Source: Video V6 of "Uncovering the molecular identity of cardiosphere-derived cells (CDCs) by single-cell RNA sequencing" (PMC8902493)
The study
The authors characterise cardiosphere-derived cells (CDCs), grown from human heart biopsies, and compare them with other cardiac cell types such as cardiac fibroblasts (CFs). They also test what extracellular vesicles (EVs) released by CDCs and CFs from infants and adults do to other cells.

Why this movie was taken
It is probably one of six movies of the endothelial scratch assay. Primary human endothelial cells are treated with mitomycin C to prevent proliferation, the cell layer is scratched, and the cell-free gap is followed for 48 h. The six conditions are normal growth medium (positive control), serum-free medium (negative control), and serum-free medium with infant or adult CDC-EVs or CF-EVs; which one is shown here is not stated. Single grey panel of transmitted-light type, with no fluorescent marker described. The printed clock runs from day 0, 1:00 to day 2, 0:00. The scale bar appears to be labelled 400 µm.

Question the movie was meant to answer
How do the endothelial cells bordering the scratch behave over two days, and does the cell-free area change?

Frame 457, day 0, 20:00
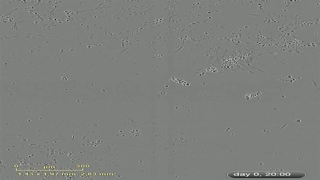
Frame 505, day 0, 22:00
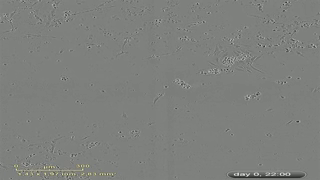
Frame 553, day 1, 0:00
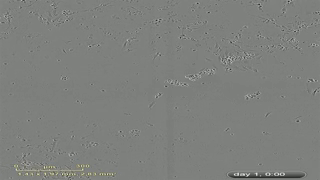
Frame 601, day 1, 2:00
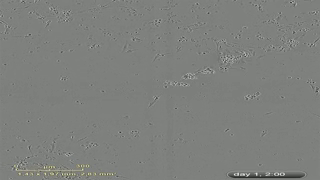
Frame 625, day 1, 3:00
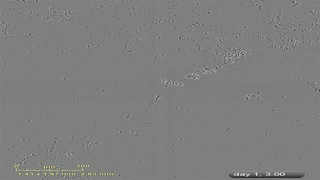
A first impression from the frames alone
The reattached clump switches from spreading to retracting about one day in, like wetting followed by dewetting. Seen: on day 0 the clump opens from a compact mass into a broad patch with cells fanning on both flanks. Between about day 0, 22:00 and day 1, 3:00 the gap-facing fan thins, the string breaks from the core and the core compacts. By day 2 the core is a compact band near the upper sheet. Established: cell aggregates can change from spreading to retracting when contractility and cell-cell adhesion exceed substrate adhesion. Inference: loss of growth-factor support, delayed mitomycin stress or rising contractility may trigger the switch. The near-coincidence of these events suggests a change in state, not only random rearrangement.

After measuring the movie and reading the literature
Spread cell clump pulls back after one day
In one film, one clump of blood-vessel lining cells spreads in a scratch, keeps roughly that size until hour 22 and then loses most of its gap-facing fringe in about six hours; the cause is untested, and new clumps landing beside it may have played a part.

The cause of this retraction is untested. No force, adhesion, junction or inhibitor data exist in the files, and the one available test, a shared switch time, failed: 0 of 3 other clumps measured, in two control movies, shows a step at that hour. The claim concerns one clump in one of six movies.

What is seen is real. A clump below the upper scratch border, by file order in the serum-free well with adult fibroblast vesicles, spreads from about 17 to 47 thousand square micrometres in 12-13 hours. It stays at 40-47 until hour 22 and falls to 26 by hour 27. The loss is largest toward the gap: 59% of the flank, against 31% of the whole clump. Drift and focus do not explain it; a motionless clump keeps its area. Images show fan cells disappearing singly between hours 23 and 28.

Several measurements speak against a clean switch. In a wider box the five-hour fall is only about 24%, because the core also moves. Core area declines gradually from about hour 12, and two-slope fits do not place a change at hour 22-27. The plateau contains an earlier dip of the flank, 17.9 to 12.9 between hours 15 and 18, that reversed. The core had begun to move toward the sheet before the fall. Falls of similar size occur elsewhere in the controls, and a small dip in border coverage starts at hour 24 in three of six movies.

The first reader's string event is wrong. At day 1, 3:00 the string joins the core; only its outer left piece separates an hour later, and thin bridges to the core last until about hour 44. Parts of the string are new clumps that appear within one hour at hours 16 and 23. Each landing is followed by a flank fall, so recruitment or pulling by the arrivals is a serious rival, from two events only.

A well-wide decline may add to it: four of five other regions fall by 6-19%, while one rises by 12%. The best account is local re-gathering, by contraction or by cells walking away; the movie cannot separate these.

The paper reports gap area only, in the text read and in Fig. 5; pictures of Suppl. Figs S12 and S14 were not opened. The nearest paper opened, a review, describes wetting and de-wetting of epithelial monolayers; the two primary papers were unavailable. What remains new is one unlabelled endothelial example.

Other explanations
Rivals overlap and do not sum to one.
1) Ordinary rearrangement, cells leaving one by one: for, a lone spindle is left at h29-31 and the upper-right sheet gains 12%; against, the short directional loss. Not separable from contraction here. 30%.
2) Newly landed clumps recruit or pull fan cells: for, landings at h16 and h23 are each followed within 1-2 h by a flank fall (17.9 to 12.9, then 16.3 to 6.0), and the chain joins the core at about h27; against, the first fall reversed, and two events are few. 25% as a contributor.
3) Serum-free or mitomycin stress in the whole well: for, 4 of 5 other regions of the same well also fall (-12, -6, -19, -6%), upper-left by several SD, and the lower-left continues to -21% by h41-48; against, one region rises 12%, changes are far smaller than at the flank, and no burst of rounded cells is seen by eye. No death marker. 15%.
4) Contrast loss: against, stable control clump, flat sharpness, five thresholds. Unseen thin lamellae cannot be excluded. 7%.

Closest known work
Nearest opened: PMC11378474 (passages), a review stating that epithelial monolayers wet or de-wet by competition between traction and contractile intercellular forces, citing Perez-Gonzalez et al. and Douezan & Brochard-Wyart. Same: spreading then retraction. Different: epithelial monolayers, theory and measured forces. Left as new: only an unlabelled single example with a re-landed endothelial clump.
PMC12442610 (passages): spheroid active wetting in breast cancer; no retraction in the passages read.
PMC6753015 and PMC3088609: tried, not in the open collection, not read.
PMC5520733 (search result only): serum deprivation induces endothelial apoptosis.
Nine searches returned no paper on a re-attached endothelial clump in a scratch; the search covers titles and abstracts only.

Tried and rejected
Two-slope fits gave broad ranges (fan h30-42) and did not place the change at h22-27; timing rests on the step fits and raw series. The automatic lower-edge tracker was unstable because neighbouring clumps merged. Largest five-hour local falls are not unique to V6: V2 -28, V1 -25, V6 -21 x10^3 um2. V6 window falls peak at h20-24, but windows overlap and were not split by region. Border-band coverage has its largest four-hour fall starting at h24 in V1, V5 and V6; in V1 it follows a one-hour spike (458, then 413), so a plate-wide imaging or handling event is not excluded, although V6 sharpness is flat. Correction to my first draft: I had said that the h16 landing was followed by no fall; the flank did fall, then recovered.

